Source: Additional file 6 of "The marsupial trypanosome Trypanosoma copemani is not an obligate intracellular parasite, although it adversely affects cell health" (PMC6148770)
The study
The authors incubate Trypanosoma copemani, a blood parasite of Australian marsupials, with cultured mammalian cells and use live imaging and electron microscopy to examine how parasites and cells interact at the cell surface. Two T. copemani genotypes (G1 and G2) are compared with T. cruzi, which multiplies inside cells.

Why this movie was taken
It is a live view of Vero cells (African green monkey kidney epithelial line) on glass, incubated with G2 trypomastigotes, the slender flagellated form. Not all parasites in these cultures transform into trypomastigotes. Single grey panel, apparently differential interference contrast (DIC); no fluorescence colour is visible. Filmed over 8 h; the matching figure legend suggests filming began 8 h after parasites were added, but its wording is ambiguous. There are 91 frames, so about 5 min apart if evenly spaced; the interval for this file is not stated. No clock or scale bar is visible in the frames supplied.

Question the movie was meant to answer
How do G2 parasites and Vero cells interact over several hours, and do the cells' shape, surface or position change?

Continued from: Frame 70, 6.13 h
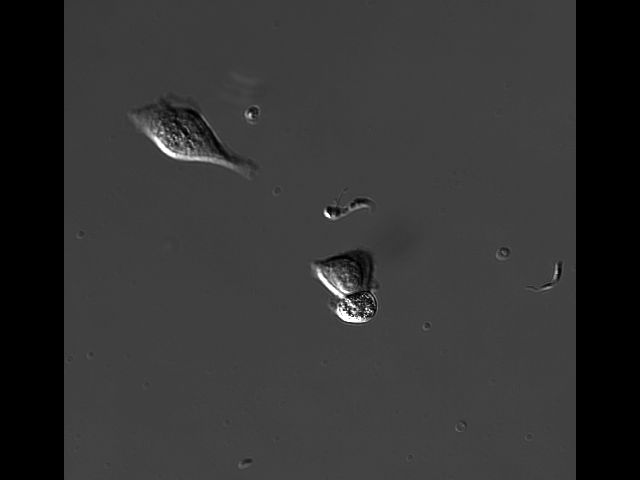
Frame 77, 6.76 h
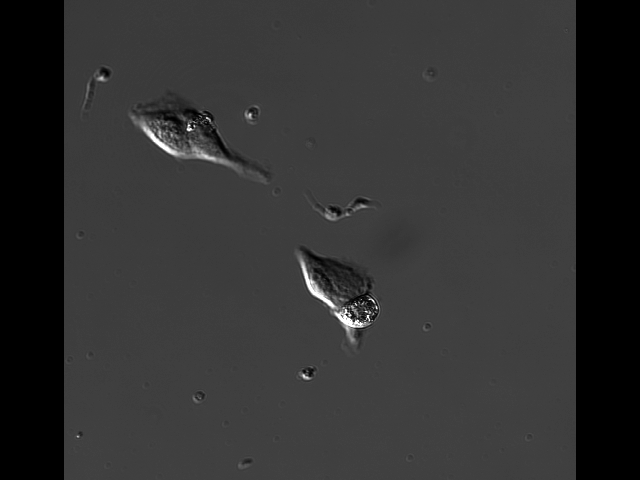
The flat Vero cell is spreading again, but along a new axis: the outer corner it lost by 6.13 h does not return, and its inner corner becomes the leading tip. Its surface roughens at 6.22 h and smooths by 6.31 h with no parasite touching either time. A slender parasite's end reaches its inner corner at 6.40 h and is gone by 6.49 h. The corner then lengthens into a point and the dome flattens, still advancing without visible contact, so actin protrusion and new adhesion are likelier than a sustained pull. A thin margin also emerges below the rounded cell, from either that cell or the flat one reaching beneath it.

The isolated cell slowly extends its tail, again toward the spot it had held before. A granular cluster appears on its flank at 6.76 h; a similar drifting body near the tail at 6.67 h suggests something landed there, perhaps aggregated parasites or debris, though local vesiculation is possible. Entry cannot be inferred.

The parasite on the glass stops swinging its free end after 6.40 h, suggesting a second attachment or declining motility.

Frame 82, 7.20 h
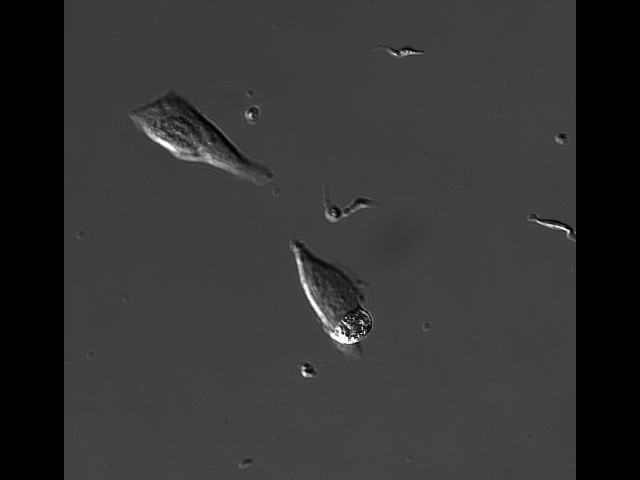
The flat Vero cell is pulling out into a long teardrop and carrying its rounded neighbour with it. Its inner corner creeps forward while its other end lengthens, and the rounded cell shifts about half its diameter away from that advancing tip in small, steady steps. No parasite visibly touches either cell, so cell-driven elongation and continued cell-to-cell adhesion explain the movement better than towing. The margin beneath the rounded cell shortens or becomes covered. Small bumps, probably blebs, sit on the flank beside the rounded cell from 6.84 h and grow into a larger cluster at 7.11 h, when a knob also forms at the forward tip, all without visible parasite contact.

The isolated cell lost its granular cluster by 6.84 h and its flank is smooth, so this was probably a passing body rather than local vesiculation. Its ragged margin flattens into a firm, angular edge by 7.11 h, suggesting stable adhesions.

The parasite on the glass swings its thin end again between 7.02 and 7.11 h, so any second attachment was reversible and lost motility is less likely. New swimmers arrive without touching cells; no entry is evident.

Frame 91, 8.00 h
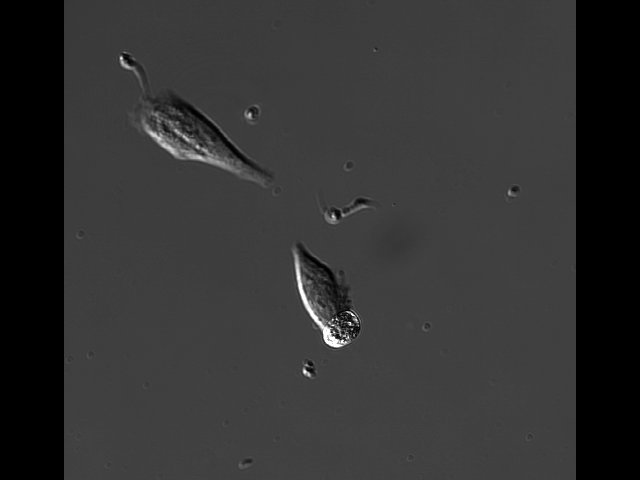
The flat Vero cell runs through one more blebbing cycle with no parasite visibly touching it. Bumps persist on the flank near its rounded neighbour from 7.29 h, line both margins by 7.73 h and stud the surface at 7.82 h. By 8.00 h most are gone, though some remain on the first flank. The cell narrows while its forward tip stalls, and the margin beneath the rounded cell disappears, so contraction now outweighs spreading. The rounded cell shifts with it, still adherent.

A parasite lies along the isolated cell's tail at 7.38 h, its knobbed end on or over the tail's tip, and is gone by 7.47 h; the tail neither blebs nor retracts. The cell's opposite, angular margin frays from about 7.64 h and draws in by 8.00 h, so "stable adhesions" at 7.20 h was too strong. A knobbed stalk then projects from that end. It resembles nearby knob-ended swimmers, so it is probably a parasite attached end-on, but a cell protrusion is possible. The fraying came first.

The movie ends with parasites able to adhere and probably tow damaged cells, but with blebbing not tied to visible contact and no entry shown.

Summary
Vero cells hold their shape through adhesion to glass and a contractile actin cortex, while G2 parasites swim, touch and sometimes grip by one end. These cells were already stressed at 0.00 h, with blebs on the elongated cell and in the clump. One clump cell ballooned by 0.53 h, and parasites gathered on it from 0.62 to 1.60 h, at first strung along a thread leading to it. It was turned around the clump and swung out and back on a probable tether (1.69–2.40 h). A second clump cell rounded up by 1.60 h and lost its smooth outline by 2.31 h. By 4.36 h both had apparently torn away as one mass, lost from view by 4.44 h with its parasites. Flagellar force probably did the towing, though flow could have helped.

The surviving cells kept remodelling. The elongated cell drew away from its tip parasites by retracting (2.22–2.31 h), rounded at 3.02 h, re-spread from 3.11 h and later regrew its tail toward the place its tip had gripped. The flat cell repeatedly blebbed and smoothed until 8.00 h, changing its long axis after 6.13 h, while its rounded neighbour never spread and was finally carried along with it.

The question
The movie answers it partly. Parasites interact from outside, through brief touches on most cells and lasting attachment to the elongated cell's tip (1.51–2.13 h) and to the damaged cells (1.87 and 3.02 h). Vero shape, surface and position clearly change: blebbing, rounding and re-spreading, and removal of probably two cells (4.27–4.36 h). Parasites probably caused that displacement. They are not shown to cause blebbing or rounding: blebs were present when filming began, recurred without visible contact (4.98 and 7.29–7.82 h) and were often absent during it. Earlier contact, before filming, could still matter. The study's parasite-free control, in another cell line (PtK2), also shows cells rounding and blebbing briefly, some while dividing. Without uninfected Vero cells, parasite-released factors, light damage and poor attachment cannot be separated. No entry is evident, but DIC cannot exclude it; earlier work credits G2 with invading and dividing in host cells (PMC3641998).

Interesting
Parasites accumulated on the ballooned cell and formed a rosette at one point (2.93–3.02 h). Exposed membrane or debris, or parasite-to-parasite adhesion, may be sticky. In the study's G2 movie with PtK2 cells, dense parasite clusters likewise sit at some propidium-iodide-positive cells from its first frame. Confidence is moderate for accumulation but low for preference. Offering parasites healthy and deliberately injured cells, marked with annexin V and a membrane-impermeant dye, would test it.

One parasite kept an end fixed on glass from 4.27 h until it left by 4.80 h, and another stayed on the glass from about 5.87 h to the end, so adhesion may be reversible and unspecific. I am fairly sure of the anchoring. In the first, the thin, probably flagellar, end swung free, which suggests that the posterior end grips. Labelled flagella and kinetoplasts, with coated and non-adhesive surfaces, could show this.

The flat cell's blebbing came in bouts that repeatedly resolved. This could reflect sublethal cortical stress from earlier contact, secreted factors or imaging. The bouts are clear, their cause is not; a bleb typically expands in 10–30 s and retracts over 1–2 min (PMC4632591), so five-minute sampling misses individual events. Faster filming of an actin reporter, with parasite-conditioned medium and unexposed controls, would help.

